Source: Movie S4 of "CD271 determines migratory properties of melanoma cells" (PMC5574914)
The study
The authors examine the nerve growth factor receptor CD271 in human melanoma and its metastases, and alter CD271 levels in cultured melanoma cells to test what the receptor does in cell migration.

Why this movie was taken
It is one of three scratch-wound movies (S4-S6) of T20/02 cells, a strain derived from a patient's melanoma. The set covers cells with stable shRNA knock-down of CD271, control-shRNA cells and GFP-expressing cells; neither the caption nor the frames say which of these is in this file. About 30,000 cells were seeded per well of a 96-well plate and a straight wound was made with a wound-maker tool. The view is a single greyscale panel with no colour marker: cell layers above and below, the cell-free scratch between. The paper gives one image every 3 h for 72 h, but the printed clock runs from day 0, 21:00 to day 1, 6:00 in the frames seen; how it relates to the time of wounding is unsure. Field 1.43 x 1.97 mm; scale bar 300 µm.

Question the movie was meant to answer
How do the cells at the wound edges behave over time, and does the width of the gap change?

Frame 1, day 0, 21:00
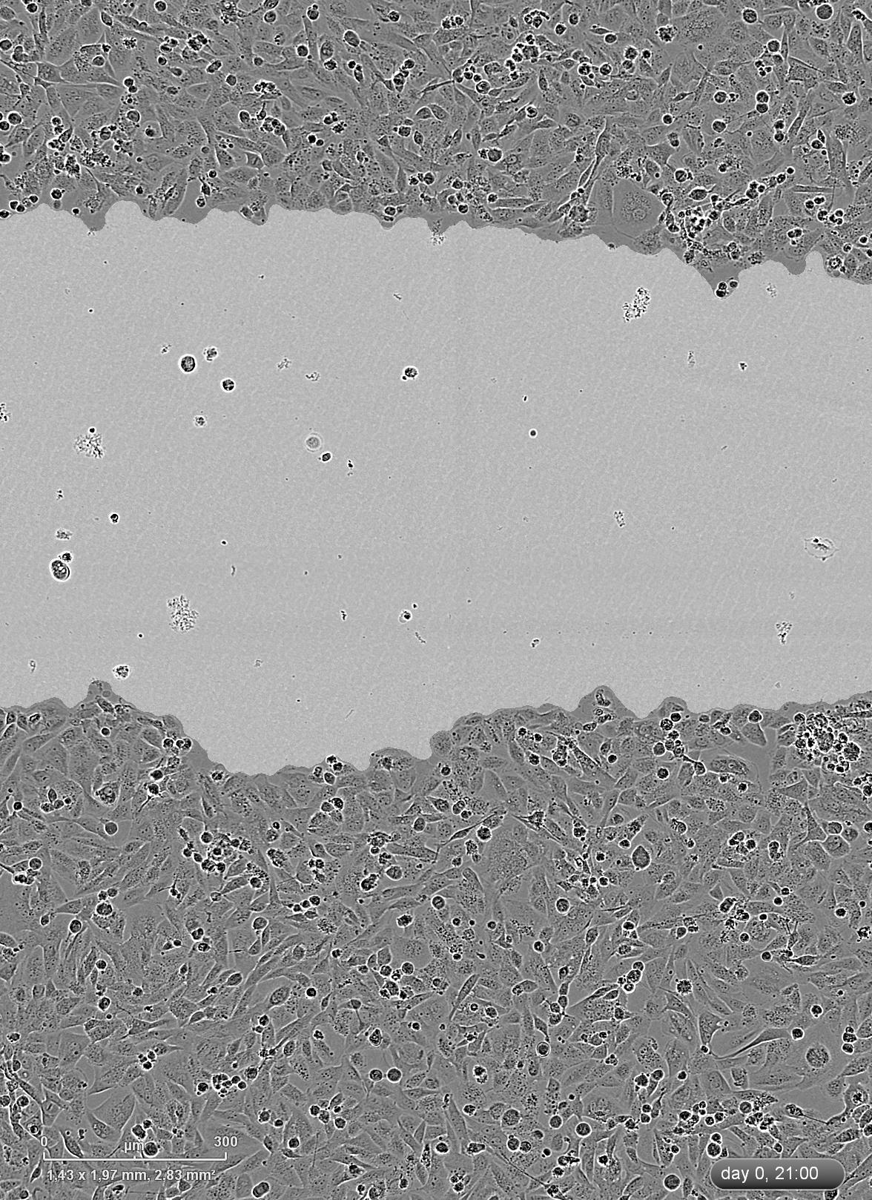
Two sheets of patient-derived T20/02 melanoma cells face each other across a scratch, and the cells at each margin now have open substrate on one side and neighbours on the other. In other migrating cells, such a free edge promotes Rac- and Arp2/3-driven actin assembly, so that lamellipodia push outward, adhesions grip the substrate and myosin pulls the body after them; division behind the front can also help fill the space. CD271 has no kinase domain and signals through adaptors and co-receptors (PMC7564075). The experiment asks whether its level changes this movement, but which CD271 condition is shown here is unknown.

At this point the gap is wide open, about 800 µm on average and 0.67–0.93 mm locally. Behind it the cells are nearly confluent, polygonal to spindle-shaped, with many rounded cells that could be mitotic, dying or loosely attached; a single frame cannot separate these. The margins are scalloped, but their smooth shaded rim is probably an analysis mask, since an isolated spread cell lacks it, so it cannot show how far edge cells have already spread. Within the gap lie round cells, granular remnants that are probably wounding debris, and at least one cell spread on a thin lamella with no contact to either sheet; it was probably left behind or resettled after the scratch.

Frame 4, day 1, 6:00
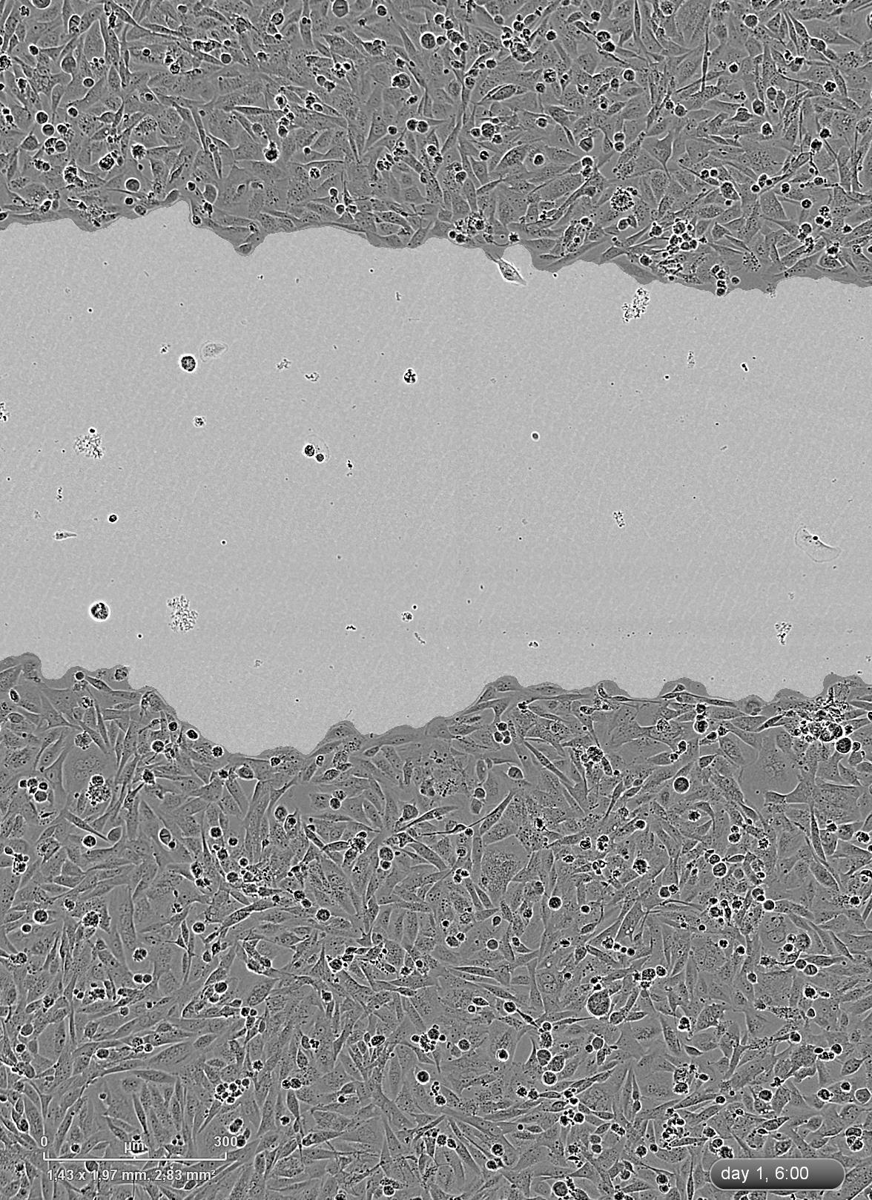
Both sheets are closing the scratch slowly and unevenly: over nine hours the gap narrows by roughly 60 µm of about 800 µm, so each margin averages only 3–4 µm per hour. The lower sheet gains most, mainly at one end and along the flank of its deep bay. Part of the upper margin falls back, by up to about 25 µm, so edge cells probably alternate between protrusion and contraction. The pale shaded rims along the margins are not reliable lamellipodia, because that shading is probably an analysis mask; the cell bodies close behind them do move forward. One spindle-shaped cell now extends from the upper sheet, apparently still tethered, but otherwise the fronts stay continuous.

Behind the edges many cells look more elongated and have changed position, without a common heading toward the gap, so much of their motility probably does not advance the front. Cell division may add to the advance, but these frames cannot separate it from migration.

Cells stranded in the gap also spread without travelling far: one that was rounded has flattened, and the one already spread now has a broad, fan-like lamella.

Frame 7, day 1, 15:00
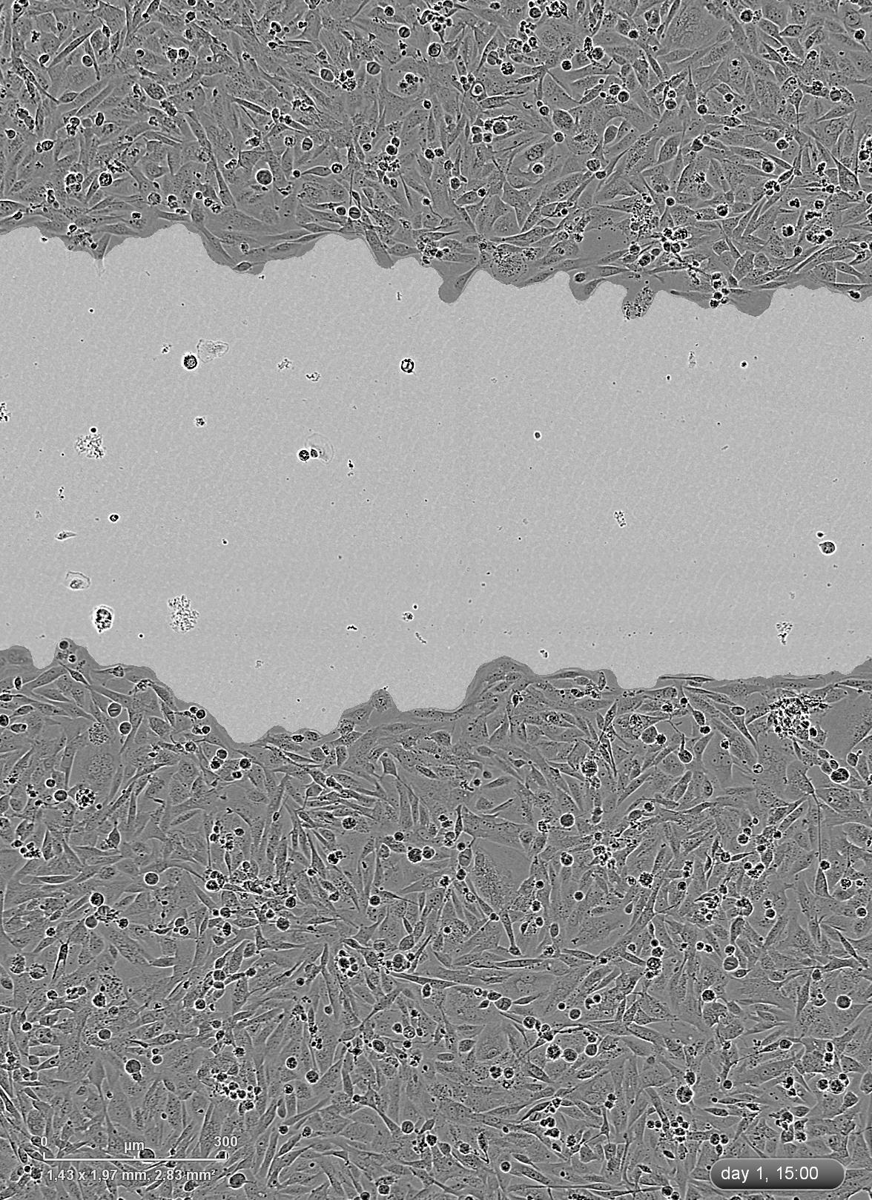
Both sheets keep closing the scratch at about the earlier slow pace: the gap narrows by nearly another 60 µm in nine hours and remains far from closed. The upper sheet, which had partly fallen back, now contributes slightly more than the lower one. Its front has broken into blunt lobes, probably local pushes by small groups of edge cells. One lobe reached a stationary granular cluster early and then stalled there.

Along one stretch of the lower margin, the bulges have flattened into a straight edge of thin cells lying parallel to it, yet this stretch still advances about 20 µm, much like the rest of that sheet. Tension along the edge, perhaps from actomyosin, could explain the alignment, but it is not holding the front back here.

The tethered spindle cell is back within the sheet. Two other cells separated briefly from the upper margin, so the fronts are not strictly continuous.

The fan-shaped cell in the gap stretched into a crescent over 100 µm long, and a compact round cell now sits in its place. If this is the same cell, it spread without travelling far; its rounding could mean division, detachment or death.

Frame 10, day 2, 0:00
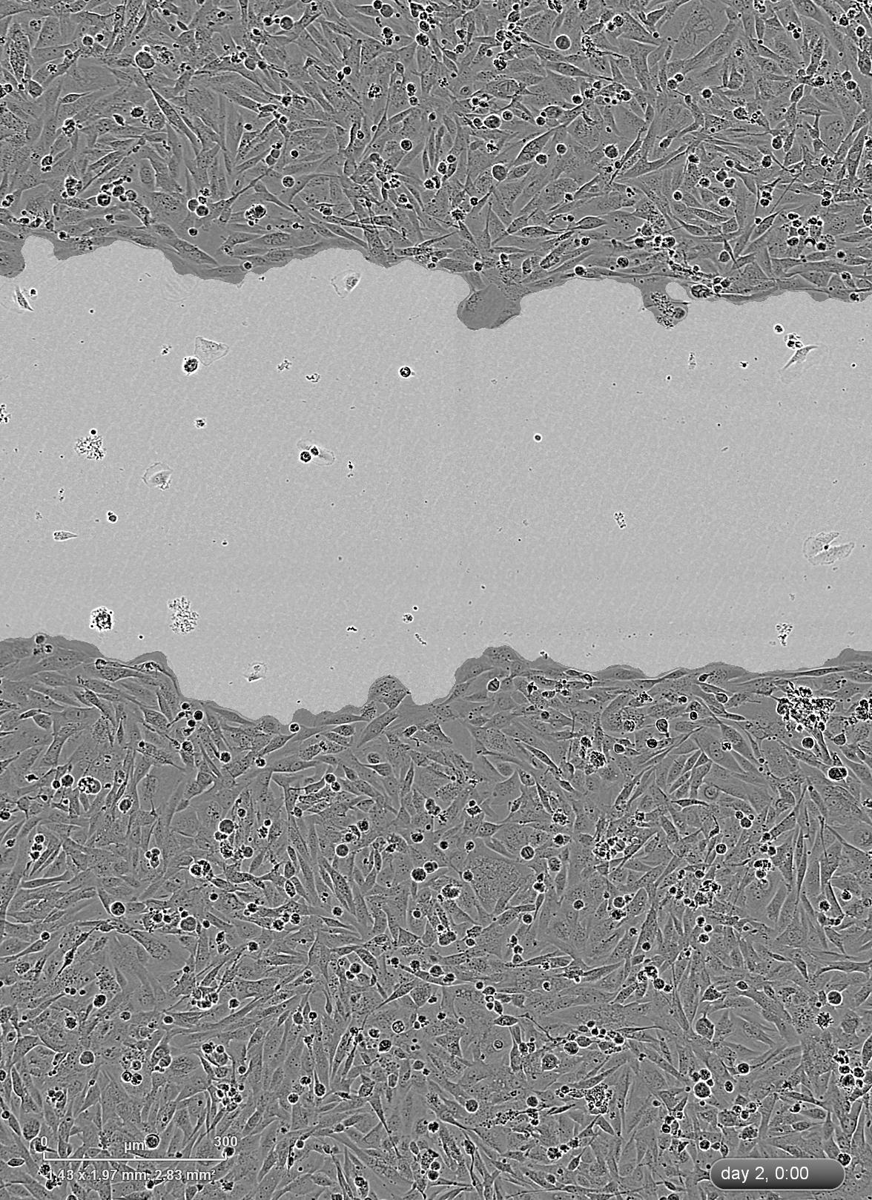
Closure slows to about half its earlier pace: the gap narrows by only 30–35 µm in nine hours, mostly on the lower side, with the deep lower bay filling most, while one part of the upper margin withdraws. Single cells now move very differently. One spread cell inside the gap probably crawled about 200 µm, some 25 µm/h or about ten times faster than the fronts, if the 3-h images follow the same cell. Other spread cells appear just beyond the margins. Crawling capacity therefore seems not to limit closure; adhesion to neighbours and poorly coordinated headings may.

One upper lobe reached outward on a narrowing neck, then the margin withdrew, leaving a spindle cell and round bodies where its tip had been, so the tether probably broke. Two neighbouring lobes converged into one broad lamella.

The straight lower edge bulges again and keeps advancing, so any tension there was not a brake. The round cell in the gap is replaced within 3 h by two flat cells lying face to face across a cleft, so it most likely rounded up for mitosis and its daughters re-spread side by side. The granular cluster I called stationary shifted about 40 µm with its lobe, so cells probably carry it.

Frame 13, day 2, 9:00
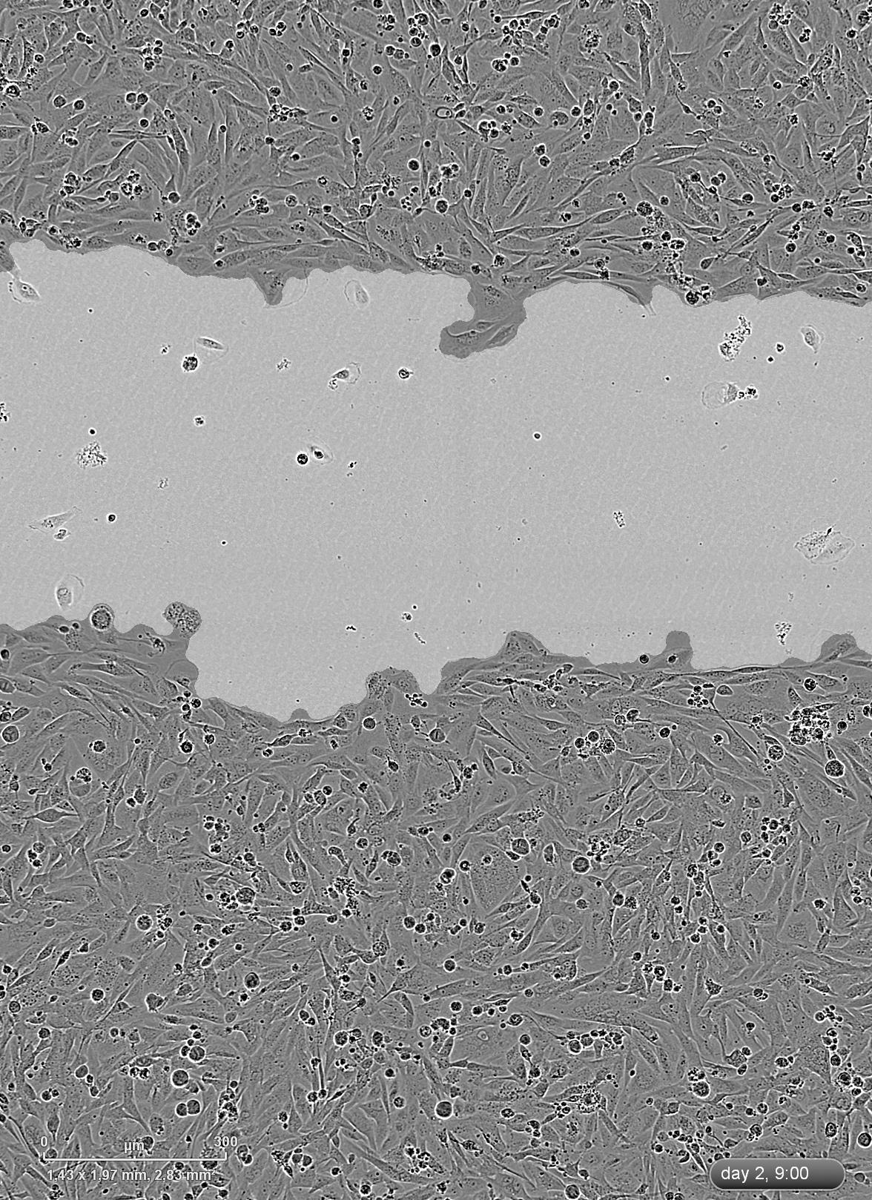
The sheets still close slowly, by roughly 30 µm in nine hours, about two thirds of it on the lower side, while single cells crawl much faster. If the 3-h images follow the same cells, one covered about 120 µm in the first 3 h, pausing against a debris clump that stayed put. Another travelled roughly 150 µm over the interval, away from the upper sheet, and a cell that probably left that margin now lies near its starting place. Escape thus adds explorers without extending a continuous front.

One upper lobe pushed out about 50 µm and largely withdrew. The central lobe, now clearly containing several cells, kept extending and turned sideways on its neck, so its cells probably remain coupled. Farther along, the granular cluster that another lobe had been carrying came free as that lobe retracted and now lies well over 100 µm away in the gap; nearby loose cells may be dragging it.

The lower sheet's largest gain is where its margin takes in two static bodies. Part of that gain is probably only the mask being redrawn around them, because the bodies themselves do not move; elsewhere the two margins advance about equally.

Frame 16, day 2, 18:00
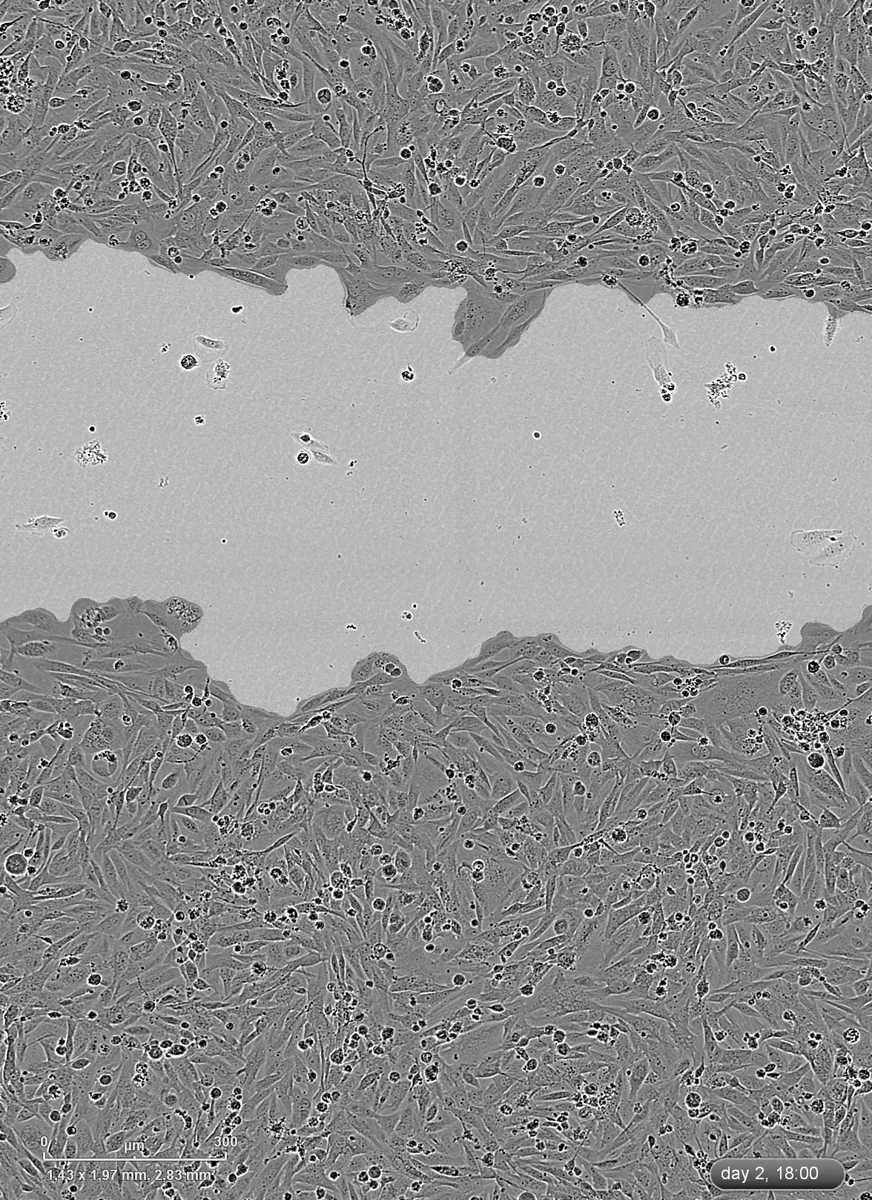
The sheets still close slowly, by roughly 20–30 µm in nine hours, and exchange with single cells now matters in both directions. A spread cell just off the lower sheet joins it within 3 h; the bay between neighbouring bulges then fills, giving a more continuous front there. At the upper margin at least one loose cell probably regains contact, while another leaves on a long, thin tail still rooted in the sheet. I earlier said escape adds explorers without extending the front, but returning cells can add to it.

The central upper lobe gains little reach but broadens at its neck, so followers probably reinforce it. Another lower bulge flattens.

In the gap, a fan-shaped cell contracts, then two elongated cells linked by a thin bridge occupy its place and separate. Division is likely, though a chance meeting is possible. One moves about 150 µm in 3 h, apparently carrying debris. Elsewhere, one spread cell becomes two, probably another division.

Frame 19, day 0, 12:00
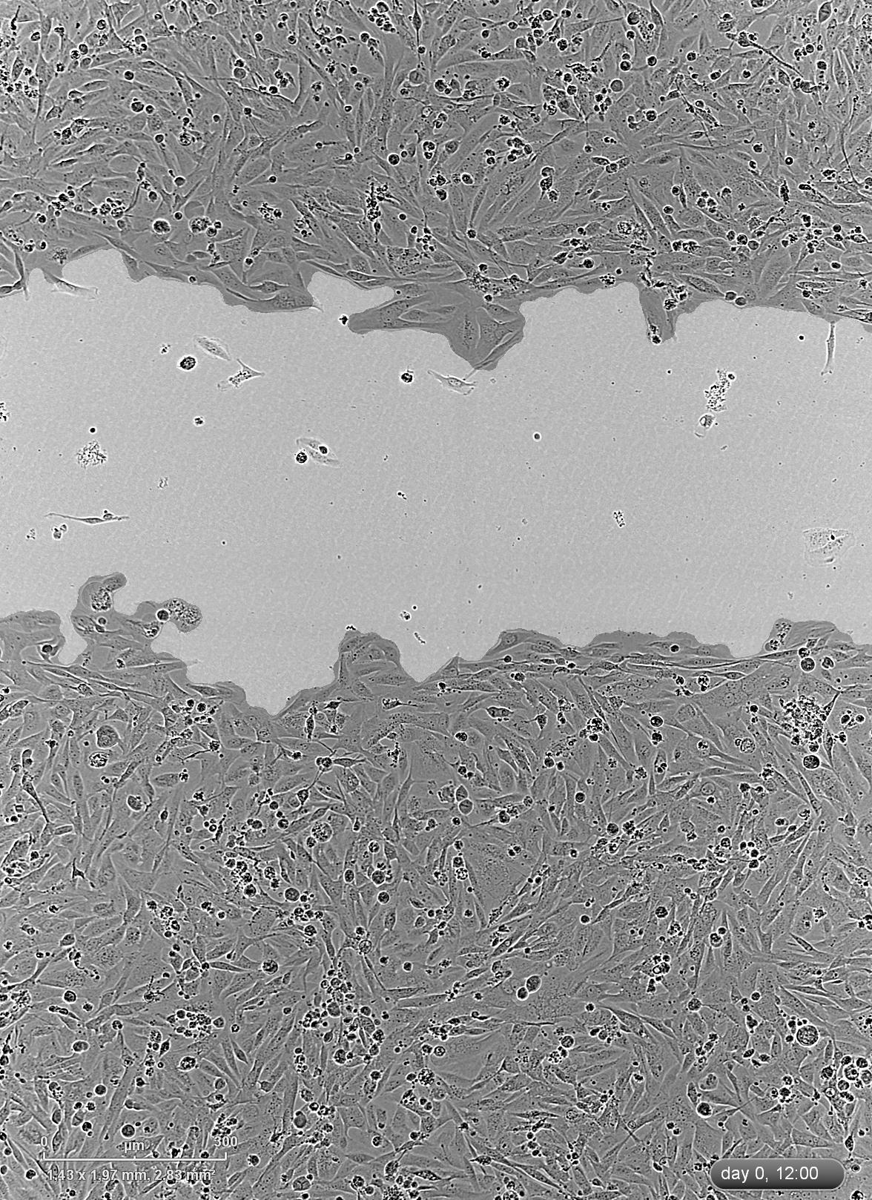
The sheets remodel their edges strongly while closing as slowly as before: the gap narrows by about 25 µm, three quarters of it from the upper side. The clock resets to day 0 partway through, but the gap, lobes and debris match the preceding frames, so this is later. The cell layers change across the reset no more than over an ordinary 3-h step, so imaging probably continued and the interval is about nine hours.

At the upper margin, the central lobe gains a side arm where a smaller lobe and a loose cell had been, probably by merging with them. Nearby, a loose cell with round bodies approaches the sheet, and a multi-bodied finger then stands there, so reattachment is likely.

The lower sheet bulges forward beside its bay, but the bay floor barely moves. Farther along, one front pushes out, then thins into a hooked stalk as clefts open on both sides, and that end of the margin loses some 15–35 µm on average. Cells probably retract around anchored granular bodies, so I overstated how stable that front's continuity was.

The two probable daughters that formed in place in mid-gap are still side by side, whereas the pair once linked by a bridge has dispersed: one still carries debris in the gap, and the other probably joined the lobe's side arm.

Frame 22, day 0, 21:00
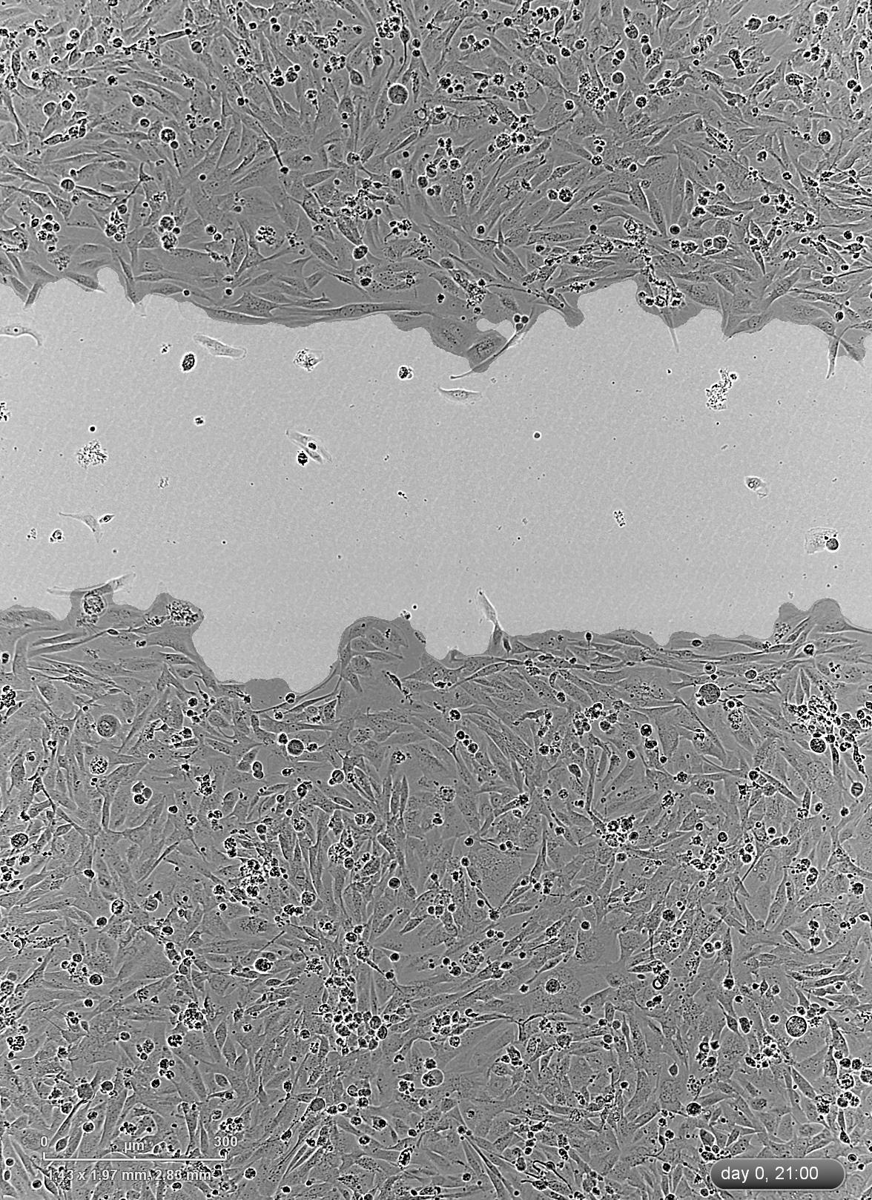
The sheets now gain mostly by filling their own indentations: the gap narrows by about 45 µm in nine hours, shared equally by the two sides. At the upper notch beside the central lobe, cells bridge the mouth within 3 h, and long cells then lie parallel to a smooth edge there, probably coupled and under tension; the space enclosed behind them still looks partly empty, so the apparent filling exaggerates the cell advance. The lobe gains no reach; its tip opens a small cleft as a spindle cell stretches out. The neighbouring multi-bodied finger withdraws into a broader front.

On the lower side, the clefts around the hooked stalk largely close and its granular bodies sit in a continuous margin, so the retraction I described was temporary. In the last 3 h the deepest part of the bay appears to fill by about 30 µm, but only with a featureless patch that holds no cell body.

One loose cell probably crawls about 130 µm into mid-gap, away from the upper sheet. The debris-laden cell elongates, contracts and keeps moving, so its granular look probably comes from its load rather than from death. In the flat pair that formed by division early in the movie, one daughter has just rounded up, probably to divide again about 45 h after its mother did.

